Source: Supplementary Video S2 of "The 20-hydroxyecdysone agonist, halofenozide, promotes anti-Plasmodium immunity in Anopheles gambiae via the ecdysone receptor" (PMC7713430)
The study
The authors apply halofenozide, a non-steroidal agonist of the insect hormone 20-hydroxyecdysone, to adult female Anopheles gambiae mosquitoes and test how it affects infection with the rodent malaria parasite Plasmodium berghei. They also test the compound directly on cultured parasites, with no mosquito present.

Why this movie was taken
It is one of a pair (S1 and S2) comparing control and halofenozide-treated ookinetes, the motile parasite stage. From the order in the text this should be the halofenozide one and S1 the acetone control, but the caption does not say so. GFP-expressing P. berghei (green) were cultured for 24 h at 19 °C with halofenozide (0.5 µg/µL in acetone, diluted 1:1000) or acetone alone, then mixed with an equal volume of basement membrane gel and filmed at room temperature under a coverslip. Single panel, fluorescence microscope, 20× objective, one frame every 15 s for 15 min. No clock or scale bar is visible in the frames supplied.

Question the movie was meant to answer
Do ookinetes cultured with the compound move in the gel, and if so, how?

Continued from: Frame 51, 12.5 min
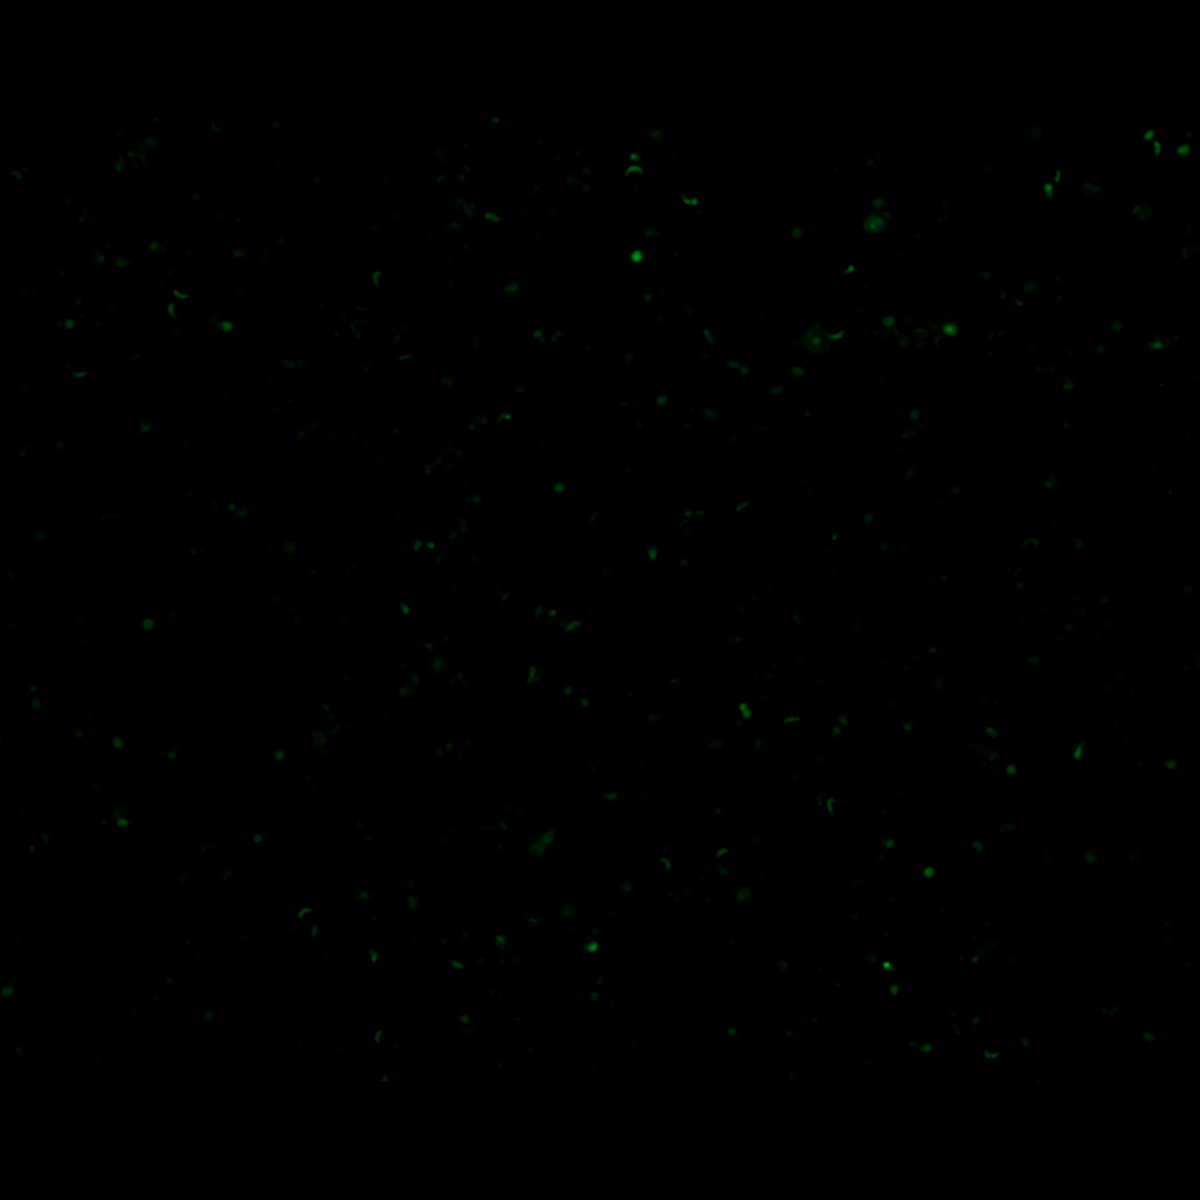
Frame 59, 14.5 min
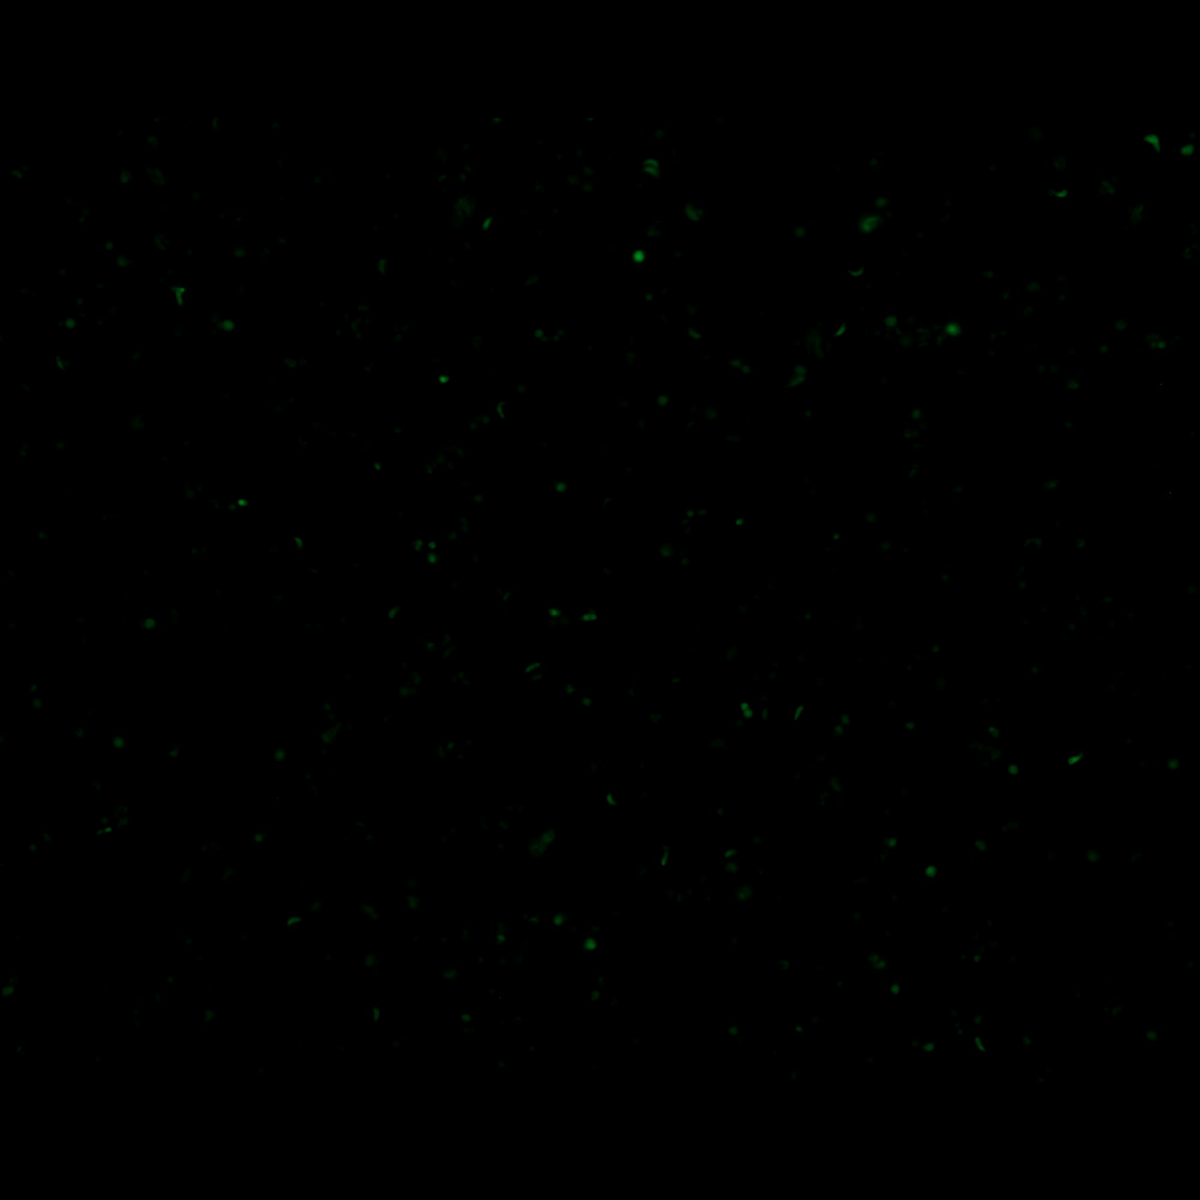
The ookinetes keep gliding to 14.5 min, near the end of the recording, though several now turn far more than they advance. Left of centre, one crescent shortens to a bright spot by 12.8 min, stays so for about a minute, then opens upright almost where it began. It was probably moving along the optical axis or briefly held while pitching, so my 60-75 s turn does not describe every cell. Another swings through both diagonals before becoming a spot, having shifted about a body length.

Other cells still make headway: one faint profile sharpens into a crescent and gains over a body length, ending against a fixed round cell. Nearby, one parasite brightens to a compact spot while another blurs, so both are probably changing depth.

If this is the halofenozide culture, ookinetes that formed kept a working gliding motor. Whether fewer formed, or moved more slowly, needs the control, and invasion is untested here.

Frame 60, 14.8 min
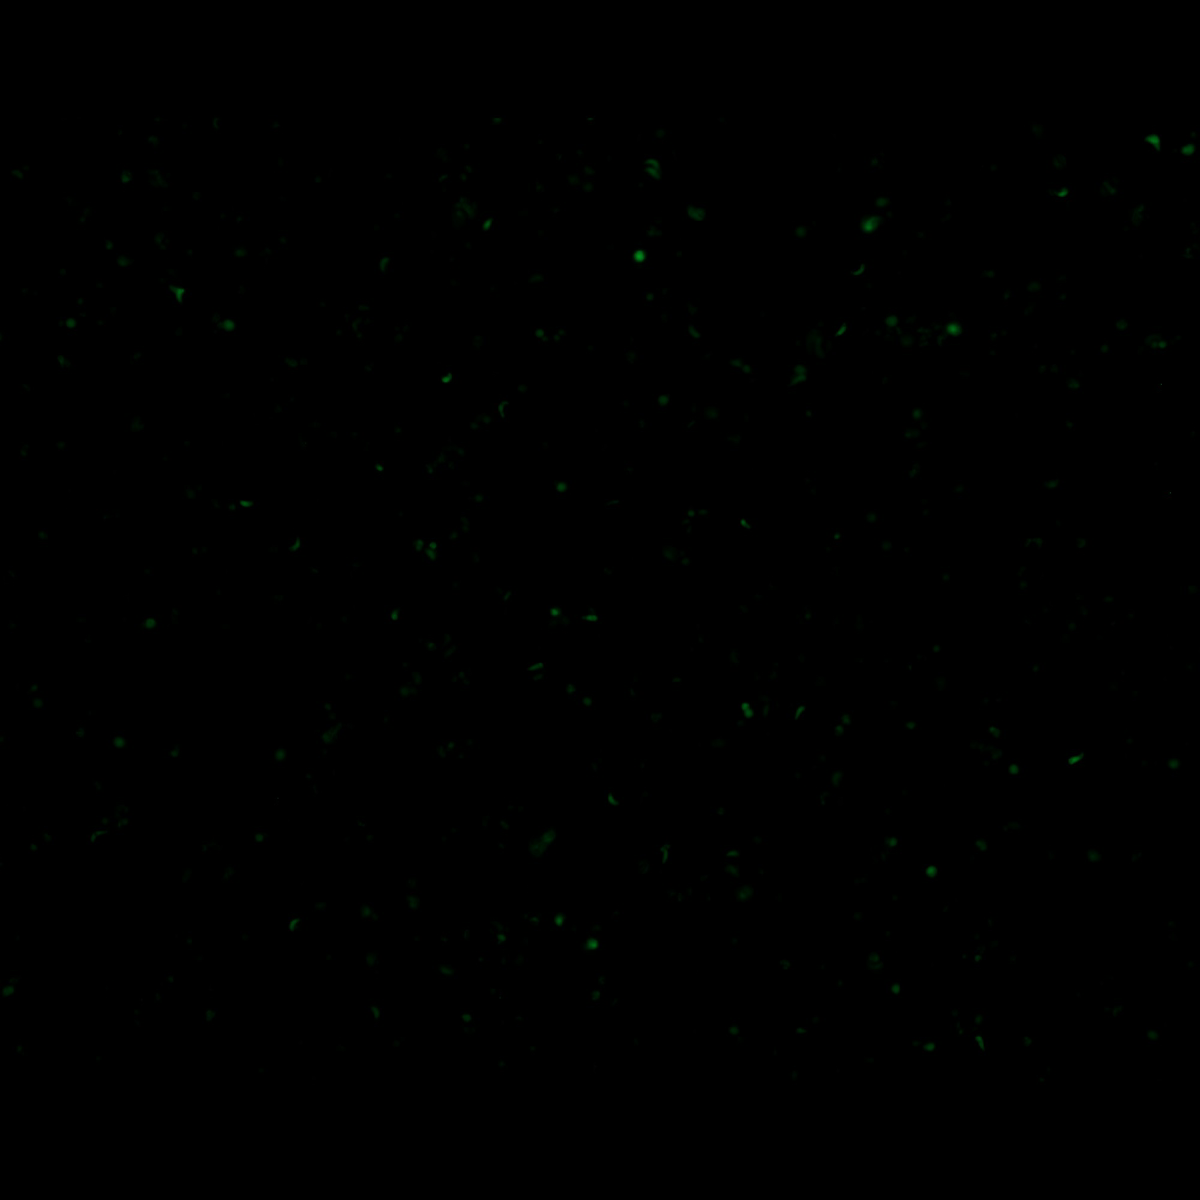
The ookinetes are still gliding at the end of the recording, and 15 s is enough to see their bodies roll. Two compact spots, one left of centre and one near the middle, lengthen into short crescents while shifting only about a quarter of a body length, as expected if end-on parasites pitch back into the focal plane. Other crescents reverse their bow or swing from flat towards upright, and one near the left edge opens into an arch as it advances over half a body length. The brightest round cells hold position, so these are still individual movements.

In a cluster of three round profiles, one becomes elongated, so it was probably an ookinete seen end-on. Counting round shapes in a single frame would therefore underestimate how many parasites had matured.

Motors were active throughout these 15 min. If this is the halofenozide culture, the exposure did not abolish corkscrew gliding. Subtler effects on speed or conversion need the control, and any effect acting through the mosquito lies outside this assay.

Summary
Plasmodium berghei* ookinetes move by gliding. In other work, secreted adhesins are pulled rearward by an actin-myosin motor beneath the membrane, and the twisted, curved cell body is thought to turn this thrust into a left-handed corkscrew (PMC4286792). Here, GFP-positive crescents were already gliding on separate headings by 0.5 min. The radial group present at 0.0 min had lost most of its crescents by 2.0 min, leaving mainly the blurred body at its centre by 5.0 min. Cells repeatedly reversed their bow, shortened to end-on spots and reopened, with cycles of about 75 s (5.0-6.5 min) and 60-75 s (10.5-12.5 min). Parasites entered and left the focal plane throughout. Gliding continued to 14.8 min but slowed: median net in-plane advance fell from about 0.9 body lengths per minute in the first 2 min to about 0.4 after 9 min. Round cells, probably unfertilised females, zygotes or arrested forms, served as a reference. Across the movie they shift slowly together, by less than about a body length, and lose over half their GFP signal, probably by bleaching. Neither explains the ookinetes' motion or its slowing, since both were allowed for.

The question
Yes, the ookinetes move, by active gliding along paths that look helical. Whether they move is answered clearly: the isolated central crescent travels about four body lengths between 0.0 and 5.0 min, about 8-10 µm/min if ookinetes are 10-12 µm long, and crescents are still rolling at 14.5-14.8 min. How they move is answered partly. Bow reversals and wavy tracks support a corkscrew, but one focal plane cannot give its true pitch or handedness, and the motor is inferred. In Video S1, presumably the acetone control, ookinetes also glide and also slow, from about 0.5 to 0.3 body lengths per minute. If the labels are as presumed, the drug neither abolished gliding nor slowed it. The higher speed here should not be credited to the drug, since there is one movie of each and the gels may differ. If the labels are swapped, the treated cells would be the slower ones. Ookinete formation, the motile fraction and mosquito-mediated effects are not tested.

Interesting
First, gliding lost about half its net speed in both movies while bodies kept rolling. Light damage, suggested by the bleaching, may weaken the motor; setting gel, spent adhesins or a shift to travel in depth could also contribute. I am confident of the slowing, not the cause. Filming fresh fields late, or with fewer exposures, would separate these.

Second, the radial group dispersed within minutes, most crescents moving outward while three on one side first converged. They may have been attached to the shared central body and escaped once the gel gave them traction. I am confident of the dispersal, much less of the cause. Filming groups before and after gel addition, with a membrane label, would test this.

Third, turning and net advance differed between cells, and some paused or swung beside round parasites. Helix pitch, body curvature, local gel density or brief adhesion may vary, but tilt in depth could produce much of the spread, so confidence is moderate. Fast three-dimensional imaging, with inert beads as controls, would measure true speed, pitch and contact.

